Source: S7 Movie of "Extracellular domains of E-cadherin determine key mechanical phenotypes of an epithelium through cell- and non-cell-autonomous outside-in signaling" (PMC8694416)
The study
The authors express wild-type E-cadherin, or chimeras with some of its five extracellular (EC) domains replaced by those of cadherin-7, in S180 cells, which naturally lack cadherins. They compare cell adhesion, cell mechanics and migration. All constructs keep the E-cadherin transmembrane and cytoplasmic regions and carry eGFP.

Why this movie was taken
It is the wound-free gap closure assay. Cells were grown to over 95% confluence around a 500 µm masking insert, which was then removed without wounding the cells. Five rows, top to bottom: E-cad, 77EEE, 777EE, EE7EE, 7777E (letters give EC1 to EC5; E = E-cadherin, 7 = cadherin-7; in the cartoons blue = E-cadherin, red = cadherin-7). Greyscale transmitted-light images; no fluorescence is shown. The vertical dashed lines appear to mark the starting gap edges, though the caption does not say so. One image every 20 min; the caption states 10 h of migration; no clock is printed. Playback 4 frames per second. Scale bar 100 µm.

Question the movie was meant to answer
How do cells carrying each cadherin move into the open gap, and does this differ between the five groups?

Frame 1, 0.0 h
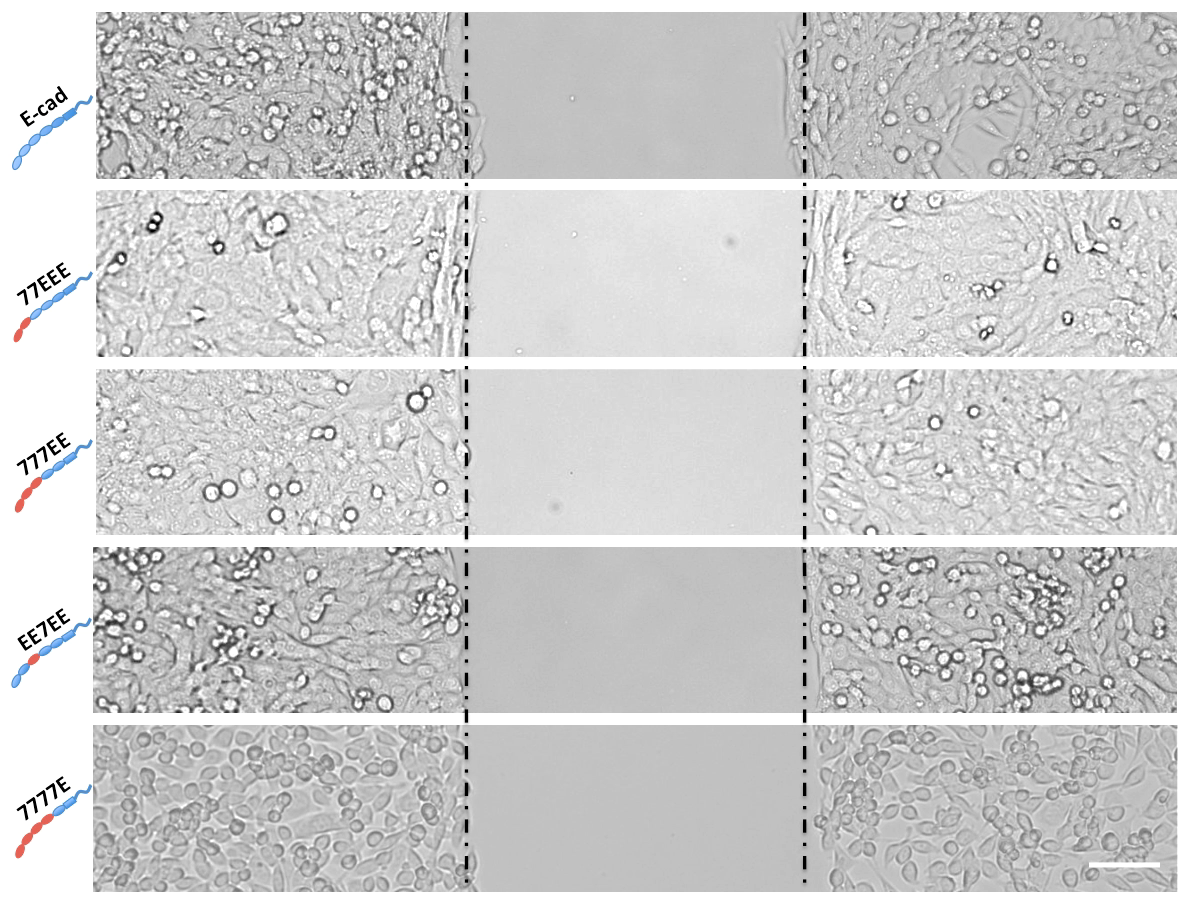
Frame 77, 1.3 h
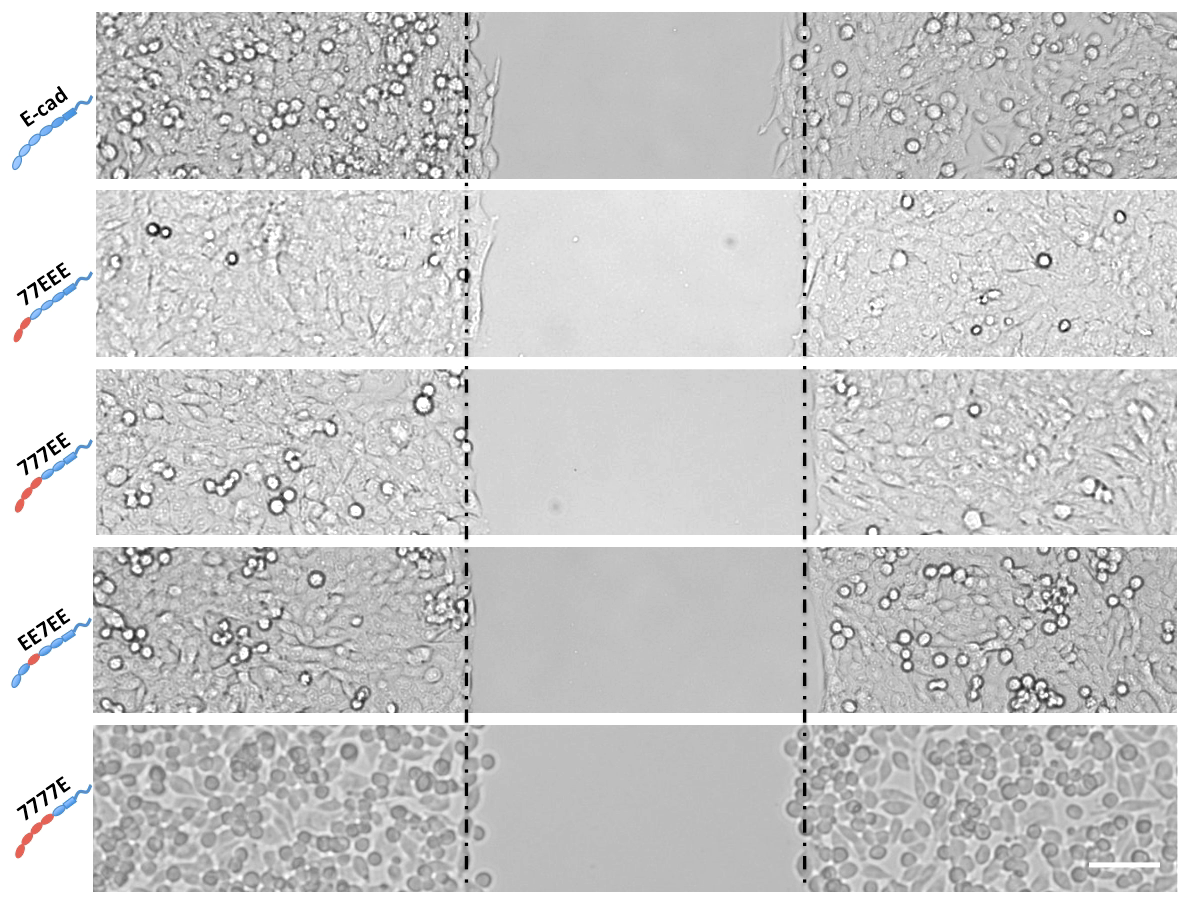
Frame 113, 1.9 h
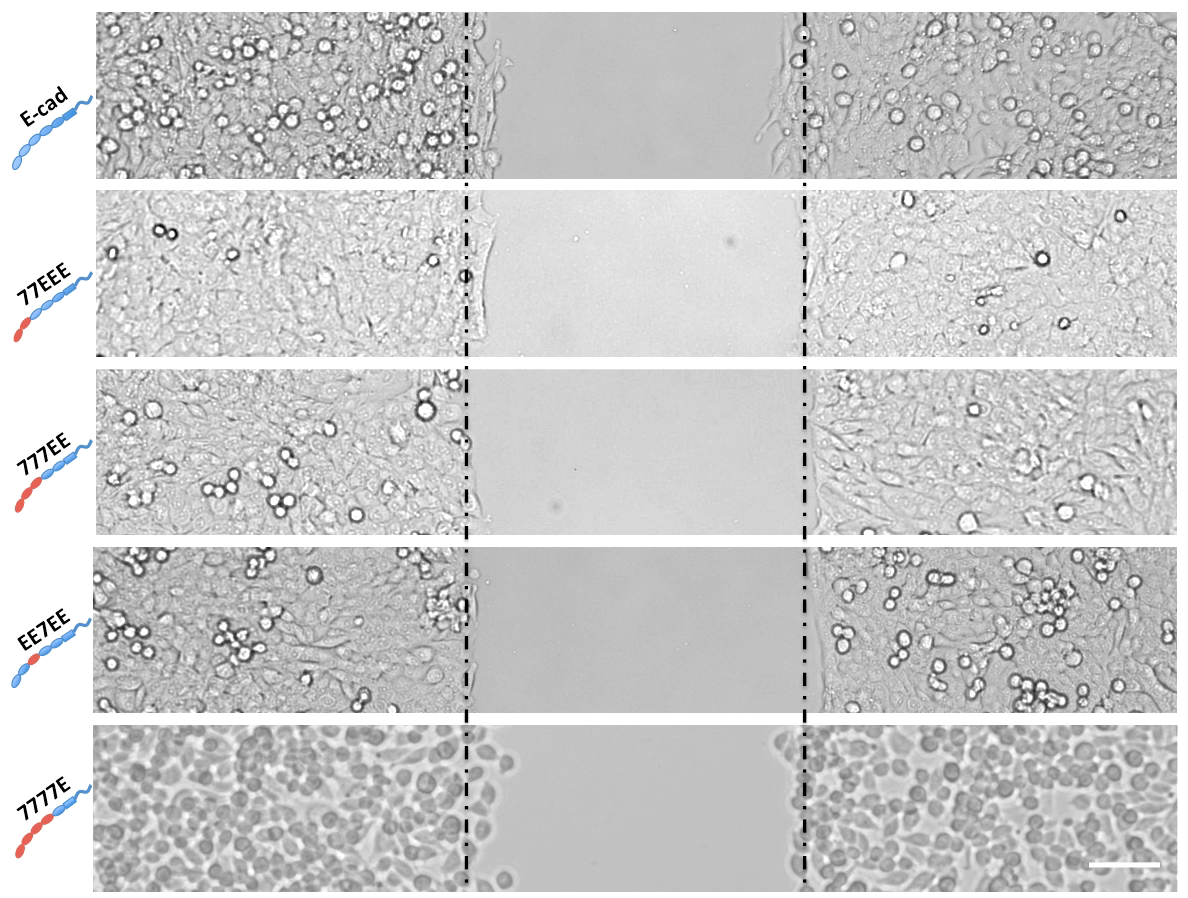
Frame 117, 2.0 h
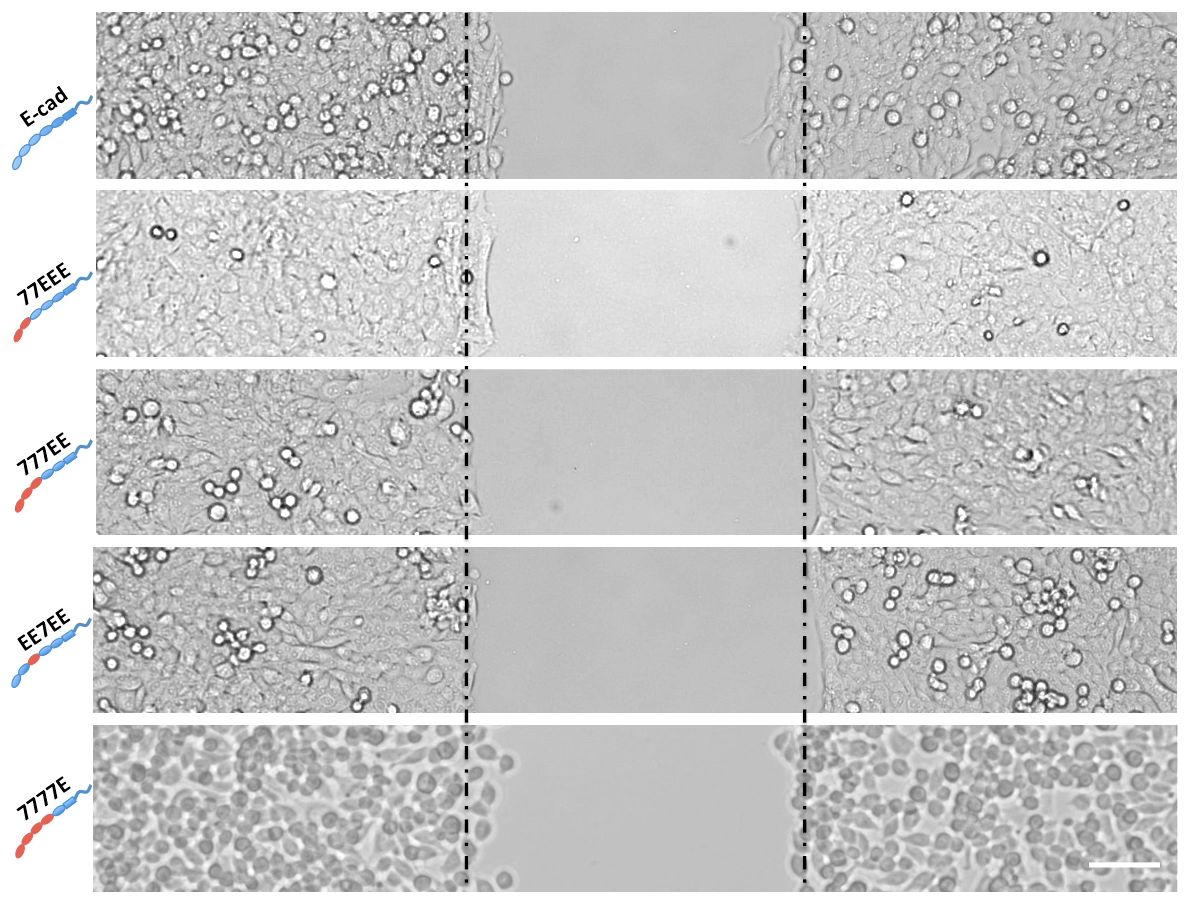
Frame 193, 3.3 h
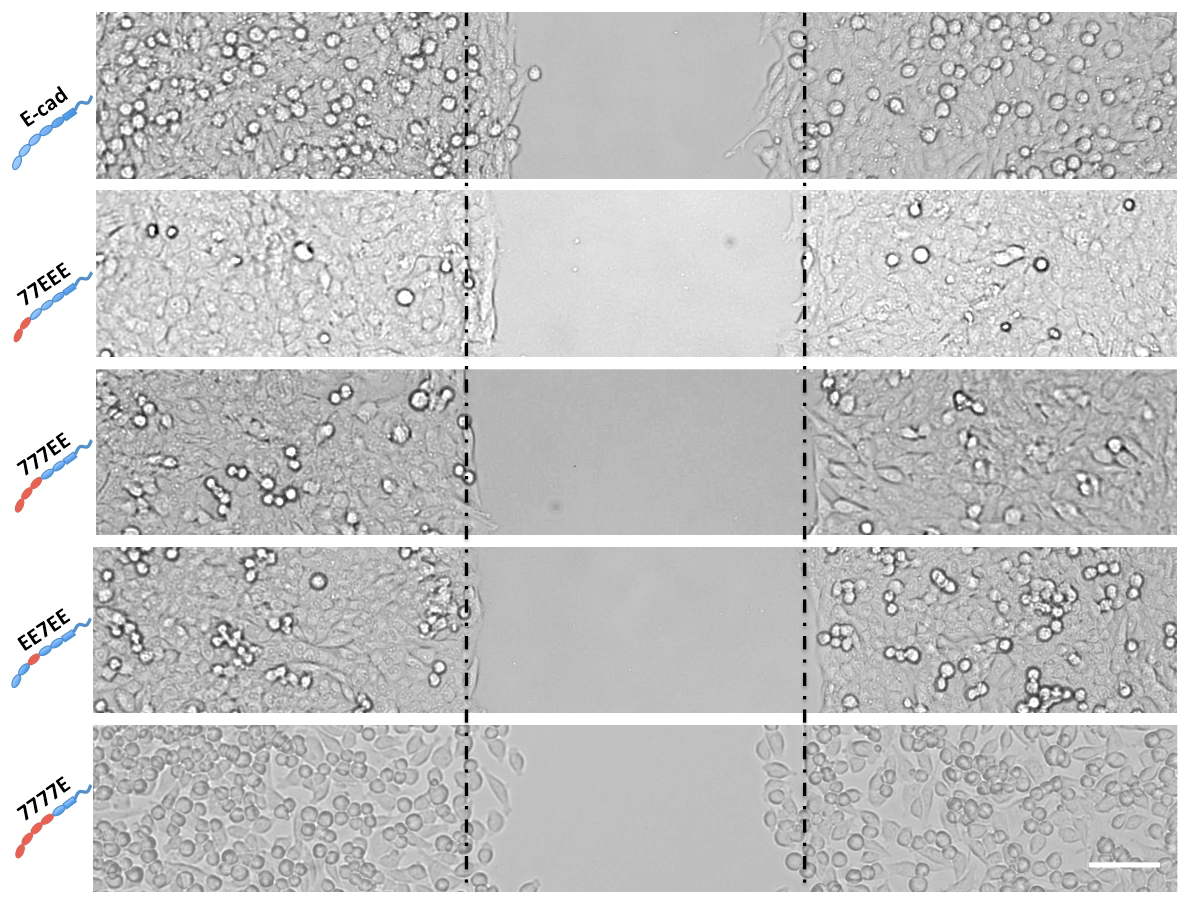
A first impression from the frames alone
Advance does not scale with the number of cadherin-7 domains: cohesive sheets advance with E-cadherin EC3 and stall with cadherin-7 EC3, while 7777E moves again as single cells. Seen: E-cad closes and 77EEE narrows as a sheet, 777EE and EE7EE stay mostly open, and 7777E populates the gap individually. Going from none to four swapped domains, the order is therefore fast, moderate, stalled, then mobile again. EE7EE stalls with only one swapped domain and with E-cadherin EC1-EC2 intact. Inference: an intermediate state may combine enough adhesion to hold edge cells with too little coupling or traction to move them; losing more adhesion frees the cells. Alternatively, the domain boundaries on either side of EC3 may affect cis packing, flexibility or surface clustering. One field per construct cannot exclude clone, density or expression effects.

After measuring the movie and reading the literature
Gap closure speed differs among five cadherin lines
In one filmed field per cell line, sheets with normal E-cadherin closed a gap within 10 hours, two lines whose third outer domain came from cadherin-7 barely advanced, and a line with four swapped domains filled most of the gap as loose single cells, as the source paper already reports.

What could not be tested comes first: with one field per construct and no matched clones, 77E7E or traction, the cause is untested. What is seen is the ordering, and it is right. Each row is about 30 real images spread over 590 file frames. Cell-covered area inside the dashed lines goes from 6 to 100% with E-cad, 3 to 58% with 77EEE, 1 to 7% with 777EE, 0 to 8% with EE7EE and 0 to 89% with 7777E (80% with the mask of). Fitted edge speeds are 27.8, 14.7, 1.2, 2.0 and 21.0 µm/h. The first four rows advance as continuous edges; 7777E enters as separate cells, judged by eye because my object counter failed. The slow sheets are not fully stalled: EE7EE creeps, mainly on the left, and 777EE speeds up late.

It is the paper's own result. Fig 6 plots the same order with n = 17-20 per group, says 777EE and EE7EE take four to five times longer, and marks 7777E as non-cohesive. Panel b appears to use these same fields. The movie's moving rows run ahead of the Fig 6a curves and its slow rows are below the Fig 6c means, so this field exaggerates the contrast. Table 2 and Fig 7 explain the pattern: EC3 gives strength, EC1-3 ductility, EC4 permits a sheet, and sheet formation slows cells. None of four other movies opened repeats the assay; the dispase movies show E-cad stretching, 77EEE snapping and EE7EE breaking into clumps.

The reader's mechanism is partly supported. Slow sheets combine weak junctions with a stiff cortex. Against it, 7777E pairs are about as strong as 777EE and EE7EE pairs (286 against 307 and 314 nN at 18 h), so losing more adhesion is not what frees the cells; poor junctional recruitment and a soft cortex differ.

The expression worry deserves a note. The paper says effects did not correlate with small expression differences, yet S1 Fig peaks lie about tenfold apart, and log peak GFP tracks tension and Cdc42 (r about 0.94, six groups, picture-read). Against it: speed and separation force do not correlate significantly, 77EEE is brightest yet faster than 777EE and EE7EE, and junctional cadherin differs by under a third among sheet-forming lines. Crowding does not explain the stall, by a crude proxy.

Verdict: real, already reported and plotted; low interest as a discovery.

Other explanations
1. Expression or population difference (about 30% as a substantial contributor). S1 Fig histogram peaks, read from the picture by me: E-cad about 6,700, 77EEE 37,800, 777EE 18,200, EE7EE 23,200, 7777E 4,000, untransfected S180 2,200, roughly tenfold apart. Peak log-GFP goes with cortical tension (r 0.94, rho 0.83, six groups) and active Cdc42 (r 0.94, rho 0.93). For: the two low-GFP lines are the two fast, soft ones; the statement that effects did not correlate with 'small differences in expression levels' does not fit S1 Fig for tension and Cdc42. Against: the speed correlation is not significant (r -0.73, p 0.16, five groups) and there is none with separation force (rho 0.05 at 1 h, 0.40 at 18 h); 77EEE is brightest yet faster than 777EE and EE7EE; junctional cadherin differs only about 1.2-1.3 fold among the sheet-forming lines and is 0.4 in 7777E (Fig 1e); S5 brightness does not show the flow spread. Expression could also be a result of the domain (protein stability).
2. Starting density (about 10%). Refractile-cell density at frame 1: E-cad 495, 77EEE 324, 777EE 281, EE7EE 457, 7777E 190 per mm2. EE7EE is almost as crowded as E-cad and barely moves; 7777E is low and moves. Crude proxy: it also marks texture and misses flat cells.
3. EC3 boundary geometry or cis packing. Not tested; models in Fig 1c predict preserved orientation and calcium sites. Cannot be excluded.
4. Artefact of brightness, focus or unequal time base (under 2%). All rows have the same number of updates to within one and the effect is far larger.

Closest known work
Nearest, opened: PMC8694416, the source itself; same movie, ordering, non-monotonic speed and largely the same explanation. Nothing is left as new in the finding; only the expression caveat on S1 Fig is added, as a correlation.
PMC8759084 (opened at passages): DNA-E-cadherin hybrid tunes adhesion in E-cadherin-deficient cells and measures collective migration; the linker restores coordination. Same question of adhesion strength and collective motion; no EC-domain swap, no EC3.
PMC12669962 (opened at passages): E-cadherin EC4 is needed for the EGFR complex and force signalling without loss of adhesion. Relevant to 7777E losing EC4; not gap closure, not EC3.
PMC6181425 (search abstract only): model in which a balance of protrusion and contractility is best for wound closure.
The paper's reference 39, the prediction it says it verifies, was not opened.

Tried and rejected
Automatic count of detached cells in the gap: failed to mark 7777E as different (dust counted in 77EEE, 7777E cells merged by closing), not used. First bright-blob density count found almost nothing in rows where round cells are visible, discarded; the local-contrast version was kept only as a crude proxy. Cell-free-patch measure was dominated by flat texture and borders; not used, though it read higher in 7777E (0.03 against 0.01-0.02). S5 panel brightness (E-cad 59, 77EEE 53, 777EE 49, EE7EE 54, 7777E 22 mean grey levels) shows only 7777E dim and goes against a large expression spread among the sheet-forming lines, but display scaling is unknown and fields contain empty area. First median-edge positions hit the mid-gap limit and the dashed lines; replaced by area inside the lines.

